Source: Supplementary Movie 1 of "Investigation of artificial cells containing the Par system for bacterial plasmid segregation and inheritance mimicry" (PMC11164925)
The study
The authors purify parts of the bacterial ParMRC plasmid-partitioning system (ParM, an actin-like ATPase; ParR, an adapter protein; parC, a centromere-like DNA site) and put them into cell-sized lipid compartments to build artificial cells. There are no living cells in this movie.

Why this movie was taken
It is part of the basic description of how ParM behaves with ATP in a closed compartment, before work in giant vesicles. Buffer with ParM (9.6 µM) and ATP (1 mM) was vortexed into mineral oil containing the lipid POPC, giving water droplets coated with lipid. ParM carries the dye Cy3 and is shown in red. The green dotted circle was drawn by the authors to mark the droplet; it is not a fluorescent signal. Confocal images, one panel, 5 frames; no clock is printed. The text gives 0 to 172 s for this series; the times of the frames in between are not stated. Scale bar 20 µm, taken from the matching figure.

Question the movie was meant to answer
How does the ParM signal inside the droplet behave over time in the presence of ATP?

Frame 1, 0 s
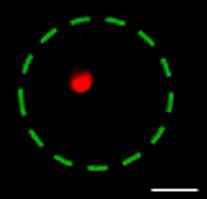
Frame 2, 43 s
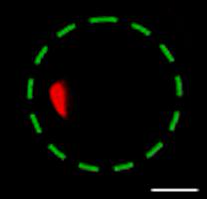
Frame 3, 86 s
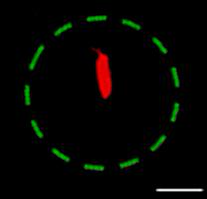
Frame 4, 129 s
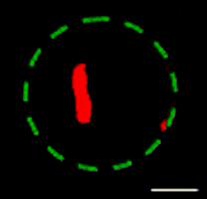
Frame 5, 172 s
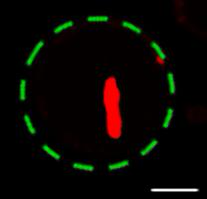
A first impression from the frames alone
One compact ParM mass becomes a single long rod, and its visible length almost triples without ParR-parC. Seen: the only large ParM object goes from a rounded body about 9 µm across (0 s) to a wedge of about 16 µm, a spindle of about 19 µm, and a rod of about 25 then 26 µm. It stays one object and does not branch, fragment or form an aster. Known: unstabilised ParM filaments are dynamically unstable with ATP. Inference: elongation with side-by-side packing converts a disordered seed mass into an aligned bundle. Growth by reorganisation from one site is less expected than many scattered bundles. The largest step is 6 µm in 43 s (about 0.14 µm/s), which is plausible for ParM elongation.

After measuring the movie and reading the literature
ParM blob becomes one rod: already plotted
In one water droplet with ATP, a blob of the bacterial filament protein ParM appears as a rod almost three times as long within three minutes; this is the growth series the authors already publish, and this movie cannot tell true growth from a rod turning into view or from a mass changing shape.

ParM is a bacterial actin relative that polymerises with ATP. The question is whether, without its partners ParR and parC, one compact mass in a droplet really turns into one long rod.

What could not be tested comes first: three-dimensional length, order inside the body at 0 s, and a droplet without ATP. This is one droplet, five single-plane frames.

The visible change is real. The main body's length rises in 4 of 4 intervals, from 9.6 to 26.2 um, and rises at all three thresholds tried. It does not branch, although a separate ParM speck appears at the edge in the last two frames. The one other movie, a vesicle, shows the same, 4.8 to 17.1 um, as does one further droplet in the peer-review file.

The cause is not settled by this movie. ATP-driven lengthening of a bundle is my first choice, at about 50 %. The authors' three-replicate curve, the diffuse ParM in vesicles kept without ATP entry and end-marking beads that separate in the ParR-parC experiments all favour it, and in the vesicle movie nominal volume rises at every step at nearly constant width.

Two measurements go against certainty. First, a rod of fixed final size, merely tilted and cut by the focal plane, fits frames 2 to 4 within 1-10 % and frame 1 within 7-15 %. Soft one-sided edges in the first two frames and shifts of 12-22 um suit that reading, which I put at about 33 %. Second, between 0 and 86 s the body lengthens and narrows at nearly constant nominal volume, as shape change would predict; the volume then doubles at 129 s, exactly when display saturation jumps. Reorganisation of a mass therefore stays possible, at about 15 %, but disorder at the start and alignment at the end were never measured.

The movie also misleads about orientation: its 129 s frame is the published panel turned by 180 degrees. Positions and angles should not be compared between frames.

The finding itself is not new. The paper reports the growth, 5.9 to 23.5 um in 172 s, and shows and plots it in Fig. 3c and 3e. ParM bundles and spindles in water-in-oil droplets with ParR-parC were published earlier (PMC6899551), and a related ParM without partners usually makes one bundle-like structure per cell (PMC4911067).

Fast z-stacks at fixed gain, with and without ATP, would separate the three readings.

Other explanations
1. Mostly reorientation: a rod of final size cut obliquely at first and lying in plane later. About 33 %. For: a fixed rod 26.2 um long and 5.6-6.4 um thick, sectioned by a plane with tilt and depth free, fits frames 2-4 to 1-10 % in length, minor axis and area, and frame 1 to 7-15 % (two free parameters for three numbers, so a test of possibility only); soft one-sided early edges and large displacements; tilt changes in Fig. R1. The same model fits the GUV frames to 4-15 %, so that movie does not exclude it either. Against: monotonic in the published n = 3 curve, unless panels were chosen; needs tilt falling in step with time; end-marked bundles in Fig. 4. Inference: Brownian rotation of such a rod is only a few degrees in 43 s, so flow or rolling is needed.
2. The first reader's version, a mass reorganising into an aligned bundle. About 15 %. For: from 0 to 86 s it lengthens and narrows (6.9 to 4.9 um) at nominal volume 425, 445, 446 um3 (threshold 60), and it passes through a spindle shape. Against: width and volume rise again at 129 s at all 3 thresholds, though saturation changes there too; constant volume to the end predicts about 3.5 um mean width against 5.4 um measured; the GUV body does not keep its volume. Disorder at 0 s and alignment later are untested.
3. Display or assembly artefact alone. About 2 %. For: 1 of 5 panels is turned and contrast varies. Against: length trend at 3 of 3 thresholds; rod and speck link frames 4 and 5.

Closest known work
PMC11164925 (source, opened) is nearest: same observation, plotted with n = 3. Nothing about the lengthening is left as new; only the unproven reorganisation reading is absent from the passages read.
PMC6899551 (passages opened): ParM in water-in-oil droplets with ParR and parC beads; bundles (asters of more than 20 filaments) and spindles tens of um long. Same protein, compartment and bundle growth; differs in ParR-parC nucleation.
PMC4911067 (passages opened): pSK41 ParM-YFP without parC and ParR forms straight pole-to-pole filaments, likely bundles, most cells having one. Differs: divergent ParM, in vivo, YFP tag.
PMC3794156 (passages opened): antiparallel pairing of R1 ParM filaments; no droplets.
PMC11322001 (passages opened): synthetic peptide-DNA filaments form spindle-shaped bundles, also in droplets; needs crosslinkers.
PMC7680900 (search listing only): fascin-actin single straight bundles in GUVs.

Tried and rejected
Integrated red as polymer mass (rises 2.9-fold at threshold 128): rejected, saturation differs between frames. Volume as a conservation test: early flatness favours shape change or tilt, the later jump favours addition; inconclusive. Fixed-rod tilt model, meant to rule tilt out: it did not. Test of whether frame 5 copies frame 4: IoU 0.89 as is, 0.87 turned, 0.63 mirrored, so similar but not a duplicate. Near-vertical orientation in frames 2-5 as real alignment: rejected, as one panel was turned. The figure file could not be loaded in the sandbox, so figure positions were read by eye. My first draft called the constant-volume rival unlikely (8 %) and did not discuss the flat early volume; that is corrected here.

